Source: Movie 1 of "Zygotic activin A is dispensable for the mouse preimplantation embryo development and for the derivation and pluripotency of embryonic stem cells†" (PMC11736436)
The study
The authors made mice carrying a CRISPR/Cas9 knockout of Inhba, the gene encoding the growth factor activin A, and test what the embryo's own activin A does in early development. Embryos are grown in vitro, away from activin A secreted by the mother's reproductive tract.

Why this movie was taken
It compares development of the three genotypes from the zygote stage onward. Three labelled panels, left to right: InhbaKO/KO (knockout), InhbaKO/WT (heterozygote), InhbaWT/WT (wild type), one embryo each. Embryos came from heterozygous parents and were genotyped after filming. The text cites Movies 1 and 2 for the mixed C57BL/6/Tar x CBA/Tar and inbred C57BL/6/Tar backgrounds respectively; this is taken to be the mixed one. Zygotes were collected 24 h after hCG injection and cultured in M16 medium droplets in 16-well dishes. Greyscale images without fluorescent markers, PrimoVision system, stated interval 10 min. Printed clock runs from 00:00:00 to 93:20:00 h. Scale bar 50 µm.

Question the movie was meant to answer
How do embryos of each genotype develop over about four days in culture, and do the course or timing differ between them?

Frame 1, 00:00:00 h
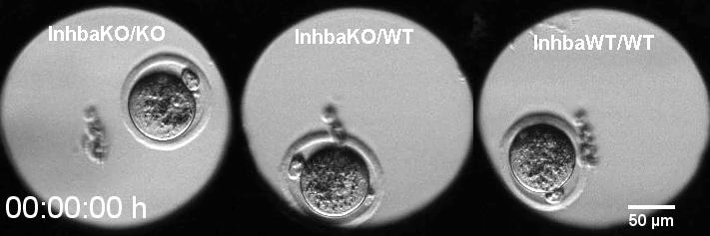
Each embryo is a single fertilized cell that will divide without growing inside its zona pellucida, the glycoprotein shell that holds the early blastomeres together. A mouse zygote runs on mRNA and protein stored by the oocyte until its own genome is strongly activated at the two-cell stage. It then normally cleaves to about eight cells, compacts, and separates into trophectoderm and inner cell mass as a fluid cavity forms.

Activin A, a dimer of the Inhba-encoded subunit, signals through activin receptors to SMAD2/3. Culture removes the oviductal and uterine supply, so the test is whether the embryo's own activin A affects this course. Knockout may not mean complete absence at first, because the heterozygous mother's oocyte could have supplied Inhba products.

All three embryos are now uncleaved, with one rounded, granular cell inside an intact zona. Polar bodies in the perivitelline space, the discarded products of meiosis, fit completed meiosis and fertilization about a day after hCG. Pronuclei cannot be clearly made out in the granular cytoplasm, so the exact point in the first cell cycle is uncertain. Nothing yet separates the genotypes, and with one embryo each, later differences could be individual variation.

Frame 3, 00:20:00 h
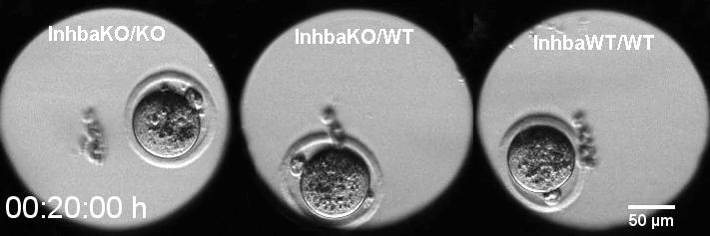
All three embryos remain in their first cell cycle, with no cleavage furrow or loss of roundness. That is expected over twenty minutes. In mouse zygotes generally, this cycle lasts most of a day, because the maternal and paternal pronuclei must replicate their DNA and move toward the cell centre before the first mitosis.

The knockout zygote moves a short distance in its well together with its zona, so this is drift of the whole embryo and not cell motility. Its granular cytoplasm looks rearranged, with small rounded features now visible near the middle. These could be organelle clusters or nucleolus-like bodies inside pronuclei, but the accompanying shift, perhaps with slight rotation or refocus, prevents a firm reading. Small dark material also comes into view beside the cell in the perivitelline space, possibly a polar body fragment. The heterozygous and wild-type zygotes are essentially unchanged, so no genotype difference in developmental progress is visible yet.

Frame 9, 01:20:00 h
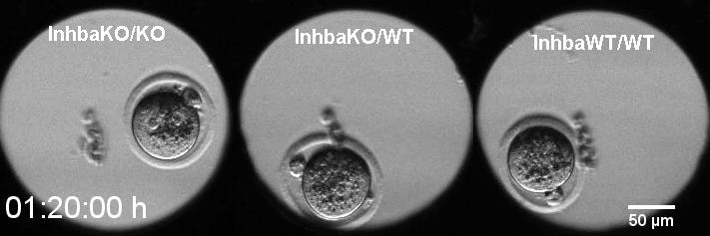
All three embryos remain in the first cell cycle, and none has started to cleave. In the knockout zygote, two smooth, rounded outlines now stand out side by side near the cell centre and persist while the surrounding granules rearrange. Their pairing and persistence favour the two parental pronuclei, or the large nucleolus-like bodies inside them, over the organelle clusters suggested earlier, though without a DNA marker this remains probable.

In mouse zygotes generally, actin and microtubules bring the pronuclei toward the centre as their DNA replicates. They stay separate until their envelopes break down at mitosis, so visible pronuclei would place this embryo before that step. The movie does not show their migration clearly.

The heterozygous and wild-type zygotes stay round and densely granular, with no equally clear pair. Their pronuclei may simply lie out of focus or behind granules, so this is not evidence of a genotype difference in timing.

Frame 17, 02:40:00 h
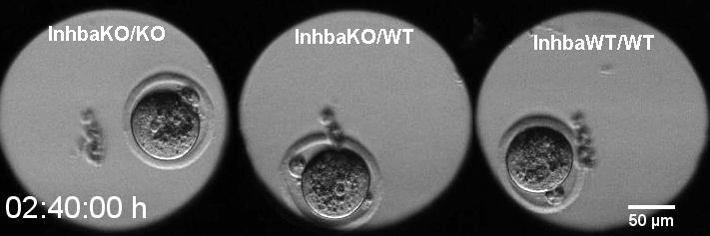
All three embryos are still in the first cell cycle. Each remains one round cell with an unchanged polar body, and no furrow forms over these 80 minutes. What changes is inside: the granules, probably mitochondria, vesicles and other organelles, keep shifting while the cell outline holds still. That fits cytoskeleton-driven mixing within a living zygote, although ten-minute sampling cannot trace its path.

The heterozygous zygote now shows one smooth, rounded outline just off its centre, faint at 01:20 and clear from about 01:40, much like those seen earlier in the knockout. It is only about 10 µm across, so it may be a nucleolus-like body inside a pronucleus rather than a whole pronucleus. In the knockout, one of the two outlines stays clear while the other becomes harder to separate from the granules. Small shifts in depth could hide one, so this does not show that the pronuclear envelopes have broken down. The wild-type centre remains obscured, and no genotype difference in timing is apparent.

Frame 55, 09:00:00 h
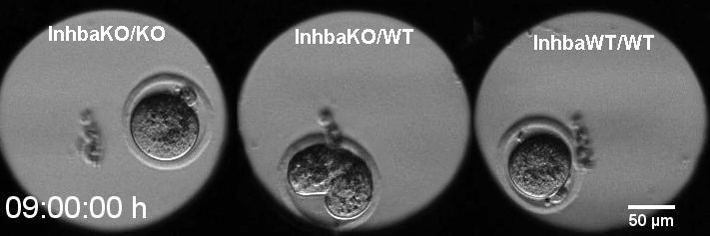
The heterozygote has completed its first cleavage: it is one cell at 07:40 and two blastomeres at 07:50. Its rounded central outline is last seen at about 05:40 and gone by 06:10, leaving uniformly granular cytoplasm, as expected if the pronuclear envelopes break down and a spindle forms. The delay of nearly two hours before cleavage fits the 90 to 120 minutes reported for the mouse's unusually long first mitosis [PMC5575289]. An actomyosin ring would then split the cell between the separated chromosomes, though neither spindle nor ring is visible here. Between 08:40 and 09:00 the sister cells shift and press against each other within the unchanged zona, so the embryo has divided without growing.

In the knockout, one rounded outline persists until about 07:30 and is gone by 08:00, when the granules look more even, so this embryo has probably entered mitosis. The wild-type cytoplasm also becomes more even, but its pronuclei were never clear; from about 07:40 its polar body deforms and breaks into smaller pieces, the usual fate of this discarded cell. Both remain uncleaved. The heterozygote's lead may simply reflect fertilization time, since the wild type has not divided either.

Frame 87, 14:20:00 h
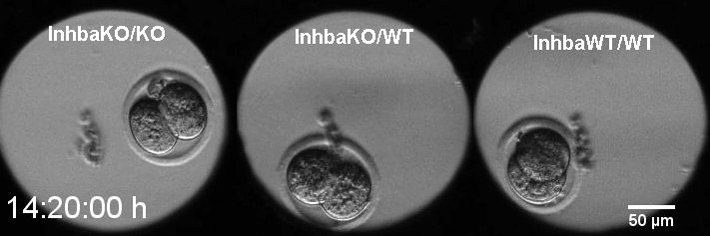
The wild-type and knockout zygotes have now completed first cleavage, so all three embryos are at the two-cell stage. The wild type is one round cell at 09:00 and two overlapping blastomeres at 09:10; one lies largely over the other, so much of the furrow is hidden from view. The knockout stretches at 09:40 and is two cells by 09:50, about two hours after its central outline vanished, which supports the reading that it had entered mitosis. It divided only about 40 minutes after the wild type, which gives no sign that losing embryonic Inhba delays this maternally driven division.

Division was quick, but settling took longer. The knockout's sister cells turn within the zona and flatten together, while the polar body comes to rest in the groove between them by 11:40. After that, little changes in any embryo except shifting granules. Mouse two-cell embryos generally spend most of a day here, with a long G2 and major genome activation; transcription itself is invisible in this movie.

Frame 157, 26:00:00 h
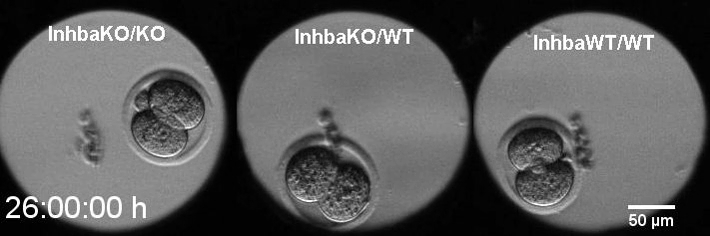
All three embryos stay at the two-cell stage throughout, with no new furrow. The heterozygote has now spent about 18 hours there, the knockout and wild type about 16, which is within the usual long G2 of this cycle. Some inbred and outbred strains arrest here in M16, the two-cell block, but C57BL/6 × CBA hybrids generally escape it, so a pause of this length is not yet arrest. In this period embryos normally degrade maternal mRNA and rely on their own transcripts, so a need for embryonic Inhba could begin to matter. No embryo is ahead yet.

The visible movement is repositioning. The wild-type blastomeres swing from overlapping to side by side, mostly by 18:10, and hold that arrangement from about 20:10; a small rounded body seen at their junction from 22:10 is probably a polar body. The knockout pair turns slightly, carrying its polar body along the groove, while the heterozygote barely moves. This is probably passive settling inside the zona.

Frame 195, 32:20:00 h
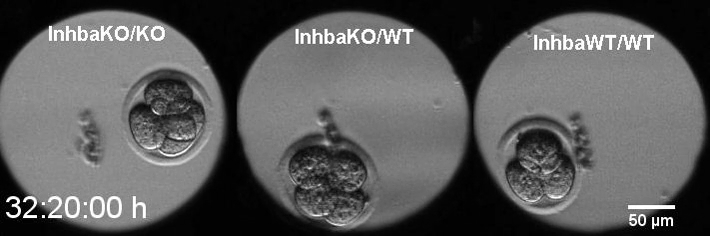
All three embryos have left the two-cell stage, so none was caught in the two-cell block. In mouse embryos generally, blocking transcription arrests them at two cells, so these embryos have probably activated their genomes. The knockout has passed this step too, although Inhba products inherited from the oocyte could still have helped.

Sister blastomeres do not divide together in the heterozygote: one cleaves at 28:40 to 28:50, the other only at 30:50, leaving a three-cell embryo for about two hours. The wild type's sisters divide almost together, one by 29:20 and the other by 29:30, and its four cells then partly overlap in depth. In the knockout, both blastomeres divide between 31:50 and 32:00, into four overlapping cells.

The two-cell stage thus lasted about 20 hours in the wild type, 22 in the knockout and 21 to 23 in the heterozygote's two cells. The knockout now trails the wild type by about two and a half hours, compared with 40 minutes at first cleavage. That is little more than the gap between the heterozygote's own sisters, and with one embryo each it cannot be assigned to genotype.

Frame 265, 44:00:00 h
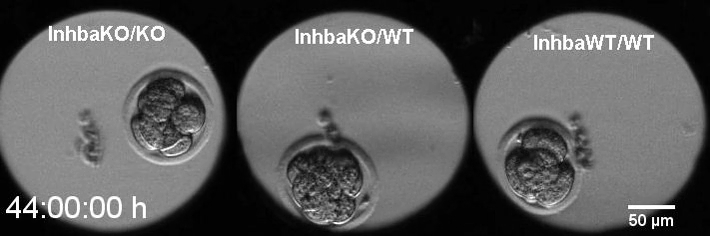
The embryos are moving through the third round of cleavage, from four cells toward eight. The heterozygote leads: a first blastomere divides at 39:50 and others follow until about 42:40. By 44:00 it is a tighter cluster, probably near eight cells, with a wider perivitelline space along one side. That could be the start of E-cadherin-dependent compaction, but cell borders are still distinct, so simple repacking is as likely.

The knockout's blastomeres first settle into a close, probably tetrahedral arrangement by about 36:10, which increases their mutual contact. They stay large until 43:20, then the first smaller cells appear from about 43:30, after a four-cell stage of roughly 11.5 hours, a normal interval. The wild type packs similarly. Its uppermost blastomere loses its inner detail and rounds up from 43:30, as if entering mitosis, but no division is visible by 44:00, more than 14 hours after its four-cell stage began. The knockout, behind at the previous cleavage, has therefore drawn level with or slightly passed the wild type, which argues against a steady knockout delay.

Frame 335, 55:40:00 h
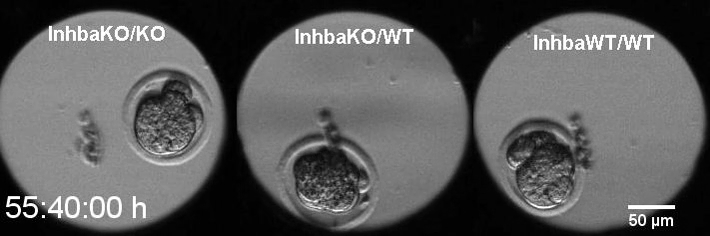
All three embryos reach about eight cells and compact in this interval, turning from clusters of separate blastomeres into tight masses with indistinct cell borders. In mouse embryos generally, E-cadherin adhesion and actomyosin tension at the outer surface flatten the cells together as they polarize, preparing outer cells to become trophectoderm.

The heterozygote leads again, largely smooth by 46:50, so the tightening at 44:00 was probably the start of compaction. The knockout completes its divisions by about 45:10, shows a rosette of probably eight cells, then loses most inner borders by 47:40 to 49:10, though its edge stays slightly scalloped. The wild type starts dividing at 44:10, has a last large cell split at about 47:00, and becomes a smooth oval only by 50:40 to 51:40. The knockout therefore compacts ahead of the wild type.

Compaction is then locally interrupted. Rounded cells bulge from the heterozygote between 50:10 and 51:20 and again near 52:40, and are drawn back each time. The knockout follows from 54:40 and the wild type from 55:10, and both still bulge at 55:40. In each embryo the first bulges come 10 to 11 hours after its first third-round division, about one cell cycle, so they probably mark cells rounding up to divide toward 16 cells. No blastocyst cavity is visible yet.

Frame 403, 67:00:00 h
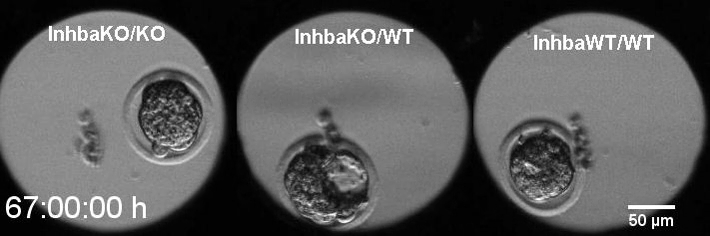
The heterozygote has begun forming a blastocyst: no cavity is evident at 63:50, a small eccentric one appears at 64:10 and is distinct by 64:20, and by 67:00 it is larger and the embryo fills more of the zona. In mouse embryos generally, outer cells sealed by tight junctions use Na⁺/K⁺-ATPase to drive ions, then water, inward; microlumens between cells then merge into one blastocoel. The denser cells beside the cavity probably include the future inner cell mass.

Before this, the large bulges in the wild type are drawn back by about 57:00, while in the knockout different cells round up in turn, the last conspicuous one at 57:40, and are drawn back by 58:10. Successive, brief rounding of single cells favours division over permanent exclusion. The heterozygote bulges once more around 60:10 to 61:30, perhaps its next division round. Small rounded bodies persist at the edge of the knockout and heterozygote, probably excluded cells, fragments or polar bodies.

The wild type is now smooth, with a small lucent patch from 66:50 that may be an early cavity. The knockout has none visible, but the heterozygote has led since first cleavage, so this is not yet a knockout delay.

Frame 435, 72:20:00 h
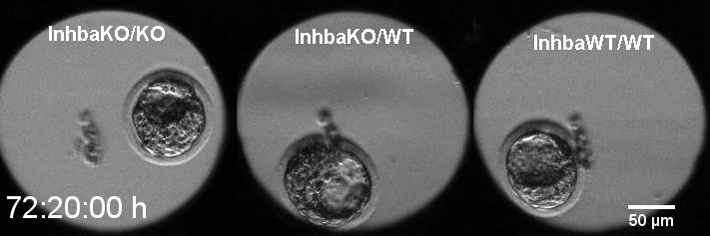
All three embryos have now begun forming blastocysts, so this knockout can cavitate without functional embryonic Inhba, although persisting oocyte-supplied product cannot be excluded. In the wild type, the patch at 67:00 was probably an early cavity: a rounded space is recognizable by 68:50 and enlarges through 72:20. The knockout remains lobed at 67:50, shows small, possible fluid spaces from 68:50 to 70:30, and has a clear eccentric cavity by 71:30. It thus trails the wild type by perhaps one to three hours, too little to assign to genotype. Both embryos round up and fill more of the zona, as expected when a sealed epithelium retains pumped fluid.

The heterozygote's cavity partly collapses at 67:50, its outline becoming smaller and lobed, then refills over several hours into a smoother, larger blastocyst. Such collapses are common in mouse blastocysts: pressure or dividing outer cells can transiently breach the seal. Refilling indicates that the trophectoderm resealed and kept pumping.

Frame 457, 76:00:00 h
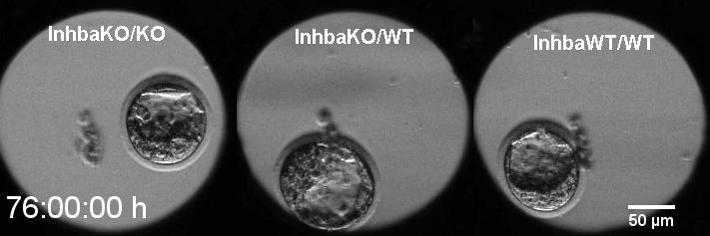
The knockout embryo is expanding its blastocyst, so its trophectoderm is probably sealed well enough to retain the fluid it pumps. Its cavity widens from a narrow crescent at 72:20 to span most of the embryo's width by 76:00, while the embryo grows about a tenth in diameter and takes up more of the perivitelline space. Its scalloped edge is largely smooth by 74:10, as expected when internal pressure stretches the outer cells. A rounded outline beside the cavity at 75:20 is no longer distinct by 76:00; it may be a fluid pocket joining the main cavity, or a cell moving out of view.

The heterozygote also expands steadily, with no second collapse evident, and remains the largest. The wild type changes least, keeping its cavity and gaining only slightly in size. The knockout now looks at least as expanded as the wild type, so its later cavitation has not become a lasting lag, which weakens any reading of it as a genotype effect.

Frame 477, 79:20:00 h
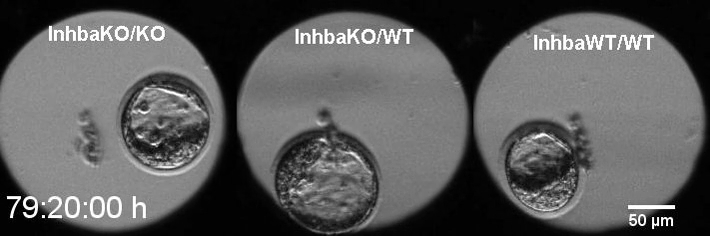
The knockout's trophectoderm keeps pumping and holding fluid, and its blastocyst gains about another tenth in diameter, roughly a third in volume if it is near spherical. The cavity deepens steadily until it fills more than half the embryo, its lining stretches into a thin rim, and the denser cells lie along the opposite side. These probably include the inner cell mass, although lineages cannot be identified without markers. A rounded body 10 to 15 µm across stays at the cavity margin throughout. It lies on the other side of the cavity from the outline lost by 76:00, so it is a separate structure, more likely a bulging cell or fragment, and the earlier outline may still have been a fluid pocket that merged.

The heterozygote expands similarly and remains largest, with its cavity now dominating. The wild type swells slightly until 78:00, then contracts abruptly by 78:20, its cavity shrinking away from the zona, and has hardly recovered by 79:20. A drop within 20 minutes fits a small leak or an actomyosin contraction better than slow loss of fluid. It is now the least expanded, so this knockout shows no deficit in expansion, though single embryos cannot rank genotypes.

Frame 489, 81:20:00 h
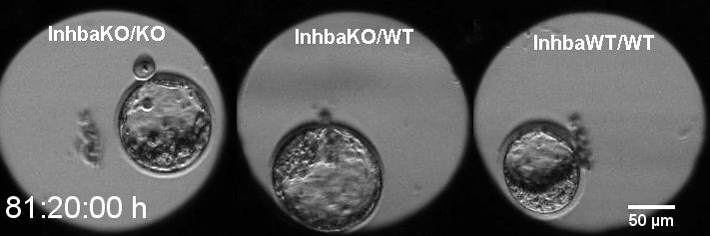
The knockout blastocyst is probably pushing cell material out through a small gap in its zona, an early hatching-like step. A narrow dark notch marks the zona at 79:30, a small body sits outside the shell at exactly that place by 79:40, and the zona looks interrupted beneath it from 79:40 to 80:00. The body reaches roughly 20 µm by 80:00 and stays put. This sequence argues against drifting debris and for extrusion through a local breach, though a continuous stalk is not resolved. A second, smaller lobe appears beside it at 80:20 and is gone by 81:00, so it is more like a membrane bleb than a lasting cell. Cavity pressure, actomyosin-driven protrusion, or both could drive this; in mouse embryos generally, proteases also help open the zona. The blastocyst does not deflate and even enlarges slightly, so its epithelial seal probably holds.

The heterozygote also expands, and its cavity now meets a compact, granular cell cluster along a sharper boundary, probably including the inner cell mass. The wild type regains a little size after its earlier shrinkage, suggesting pumping continues. The knockout thus shows no lag, but one embryo's early protrusion does not establish a genotype effect.

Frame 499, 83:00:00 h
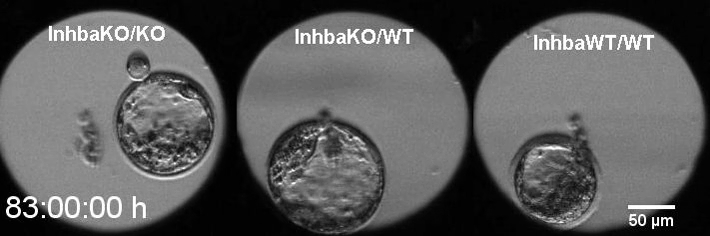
The knockout and heterozygous blastocysts keep expanding, so their trophectoderm is still pumping and retaining fluid. Each gains roughly 5% in diameter, and the rim stays thin. In the heterozygote, the granular cells beside the cavity hold their position with a sharp edge, while a darker patch appears under the neighbouring trophectoderm by 82:30. This may be overlying cells or a fold.

The knockout's external body stays at the zona and shifts slightly along it, but after its earlier growth it remains about 20 to 25 µm across. This pause suggests a stalled protrusion or a trapped trophectoderm cell or vesicle rather than progressive hatching, though a stalk through the zona cannot be seen.

The wild type is stable until 82:40, then by 83:00 moves with its zona and presents a different view, its dense cells now to one side of the cavity. Because embryo and shell move together with little size change, this is probably passive rolling, not collapse or cell rearrangement. It remains the least expanded, so the knockout still shows no lag.

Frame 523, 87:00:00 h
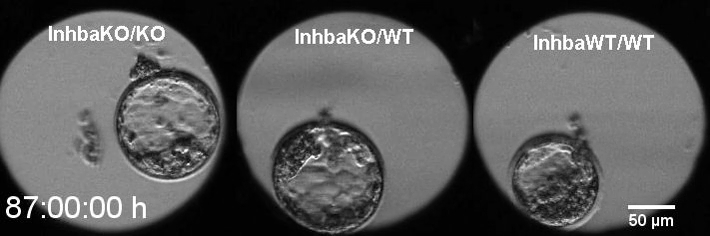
The cell material outside the knockout's zona is probably dying, not hatching. It is still a smooth sphere at 83:00, darkens and becomes granular by 84:20, breaks into lobes by 85:00, and ends as a shrunken, irregular clump with small specks nearby. Blebbing followed by fragmentation suggests apoptosis of an isolated trophectoderm cell or cell fragment, although division or simple membrane rupture cannot be excluded without a death marker. This weakens my earlier reading of it as an early hatching step.

The knockout itself does not deflate and gains up to about 5% in diameter, so its trophectoderm still seals and pumps. Its denser cells, probably including the inner cell mass, gather more clearly at one side as the cavity widens.

The heterozygote stops growing steadily and instead contracts abruptly twice: it loses about 7% of its diameter between 83:30 and 83:40, refills over nearly three hours, and shrinks again by about 5% at 86:40. Fast loss and slow refilling fit brief leaks or actomyosin contractions, each followed by resealing and pumping. Its inner cell cluster stays sharply bounded. The wild type enlarges slightly but remains smallest. No embryo has hatched, and the knockout shows no lag.

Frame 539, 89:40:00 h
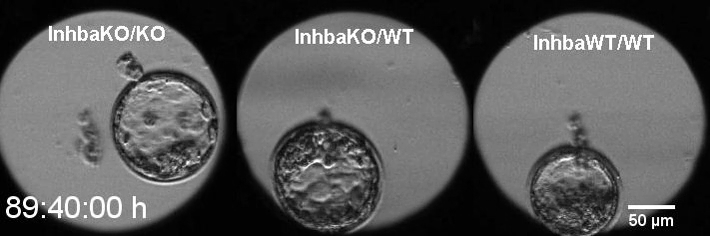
The heterozygous blastocyst partly contracts twice more. It shrinks slightly at 88:10 and refills, then between 89:30 and 89:40 loses about 9% of its diameter, roughly a quarter of its volume if near spherical. Its outline draws inward from the zona, its cavity is smaller, and granular cells spread along one side where a sharply bounded cluster sat before. Loss within a single ten-minute interval fits a brief trophectoderm leak or actomyosin contraction, as probably happened at 67:50, 83:40 and 86:40. Recovery would show that the epithelium has resealed.

The knockout stays expanded, so its seal probably holds. The cell material outside its zona does not remain the shrunken clump I described: by 87:30 it swells into pale, rounded vesicles with dark granules inside, then condenses again by 89:40. Such swelling suggests failing membranes in dying material, perhaps secondary necrosis after apoptosis, rather than renewed hatching.

The wild type shifts with its zona at about 88:20 and again by 89:30 with little size change, so it is probably rolling passively. It remains smallest, and no embryo has hatched.

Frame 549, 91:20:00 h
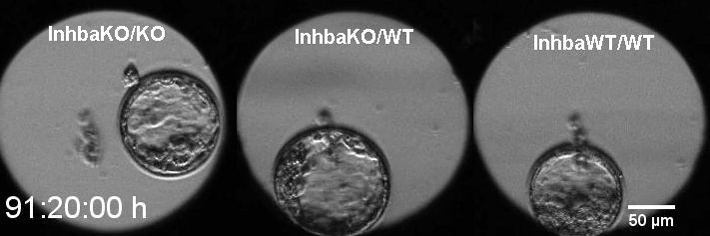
The heterozygous blastocyst has recovered from its contraction, so its trophectoderm has probably resealed and kept pumping. Its outline meets the zona again and its cavity broadens between 90:00 and 90:30, and by 91:20 it has regained roughly 8% in diameter. The return within two hours fits a brief leak or actomyosin contraction rather than lasting damage. As the cavity refills, the spread granular cells are drawn back into a cluster along one side, with a clear edge by 91:00. This is probably the inner cell mass with its overlying trophectoderm, displaced by fluid pressure rather than newly formed.

The knockout now contracts too: between 89:40 and 89:50 it abruptly loses about 5% of its diameter, and it has barely recovered by 91:20, when its cavity outline is more folded. The speed matches the heterozygote's contractions, so this behaviour is not peculiar to one genotype; a rebound would show that the epithelium has resealed. The dying material outside its zona shrinks further, with no renewed protrusion. The wild type gains very slightly and remains smallest. No embryo has hatched, and these size fluctuations do not separate the genotypes.

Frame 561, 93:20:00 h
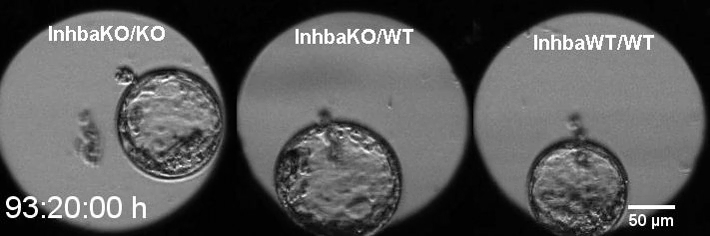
All three blastocysts end the movie by expanding, so each trophectoderm is probably sealed and pumping. The knockout gains about 5% in diameter, mostly after 92:00, and returns to its size before the 89:50 contraction; this rebound indicates that its seal is restored. A rounded outline appears beside its cavity at 91:40 and fades after 92:20, perhaps a bulging cell or fluid pocket. By 93:20 denser cells, probably including the inner cell mass, line the opposite side. The dying material outside its zona is a compact granular ball, with no renewed protrusion.

The heterozygote gains about 7% and exceeds its size before the 89:40 contraction, so the leak, if there was one, has closed. Its inner cluster, sharply bounded at 91:40, looks flatter against the wall, probably through pressure and a changed view. The wild type also expands slightly and remains smallest.

By the end, about 117 h after hCG, none has hatched. This knockout therefore reached an expanded blastocyst without clear delay, but one embryo per genotype cannot exclude subtle effects, effects on cell lineages or later requirements.

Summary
A mouse embryo cleaves without growing, first on oocyte stores and later on its own transcripts. It then compacts and pumps fluid behind a sealed trophectoderm to form a blastocyst. All three embryos followed this course. First cleavage was complete at 07:50 in the heterozygote, 09:10 in the wild type and 09:50 in the knockout. All left the two-cell stage between 28:40 and 32:00, so they had probably activated their genomes. The third cleavage began at 39:50 in the heterozygote, about 43:30 in the knockout and 44:10 in the wild type, and compaction followed in the same order, by about 46:50, 49:10 and 51:40. Cells then bulged briefly, from 50:10 in the heterozygote and about 55:00 in the others, roughly one cell cycle after third cleavage began, probably rounding up to divide. A cavity was clear in the heterozygote by 64:20, recognizable in the wild type by 68:50 and clear in the knockout by 71:30. Each blastocyst then expanded, thinning its rim and pressing toward the zona, with abrupt partial contractions followed by slow recovery. By 93:20 all were expanded and none had fully hatched. Denser cells beside the cavities probably included the inner cell mass.

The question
The movie answers this partly. It shows clearly that this knockout embryo passed every visible stage to an expanded blastocyst: two cells at 14:20, a compacted mass before cavitation at 67:00, and expanded at 81:20 and 93:20. The heterozygote led throughout, but knockout and wild type exchanged places: the knockout was 40 minutes later at first cleavage and about 2.5 hours later at the second, slightly earlier at the third and at compaction, one to three hours later at cavitation, and then larger from about 79 h on. No consistent knockout delay appears. In the companion inbred-background movie the order differs again, with the wild type cleaving first, the knockout next and the heterozygote last, so rank does not follow genotype there either. One embryo per genotype in each movie, with unknown fertilization times, cannot exclude a modest effect. Oocyte-supplied Inhba products from the heterozygous mother could also mask an early requirement; a later study found only low Inhba mRNA in oocytes and zygotes and none detectable from two cells to blastocyst, and embryos lacking the maternal supply cleaved late but still formed blastocysts [PMC12706470]. Lineage quality and implantation are not tested here.

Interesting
1. A notch marked the knockout's zona at 79:30, and cell material sat outside it there by 79:40, grew, then fragmented from 84:20, without the blastocyst deflating. It is probably trophectoderm squeezed through a small breach and then dying. Death is probable; its origin and any link to genotype are uncertain. Confocal membrane imaging with caspase and membrane-permeability dyes, across many genotyped embryos, would test this.

2. Blastocysts contracted abruptly and refilled slowly: the heterozygote at about 67:50, 83:40, 86:40, 88:10 and 89:40, the wild type at 78:20 and the knockout at 89:50. The larger losses took only 10 to 20 minutes. The volume changes are well supported; whether leakage or actomyosin contraction caused them is not. Fluorescent dextran, junction reporters and mild myosin inhibition could separate these, and filming littermates would show whether frequency varies with genotype.

3. Sister blastomeres divided about two hours apart in the heterozygote, but within about ten minutes of each other in the wild type (29:20 and 29:30) and within one frame interval in the knockout (31:50 to 32:00). The heterozygote's asynchrony is certain, but probably ordinary variation. Histone-reporter lineage tracing could test whether earlier-dividing cells favour particular fates and whether synchrony depends on Inhba.

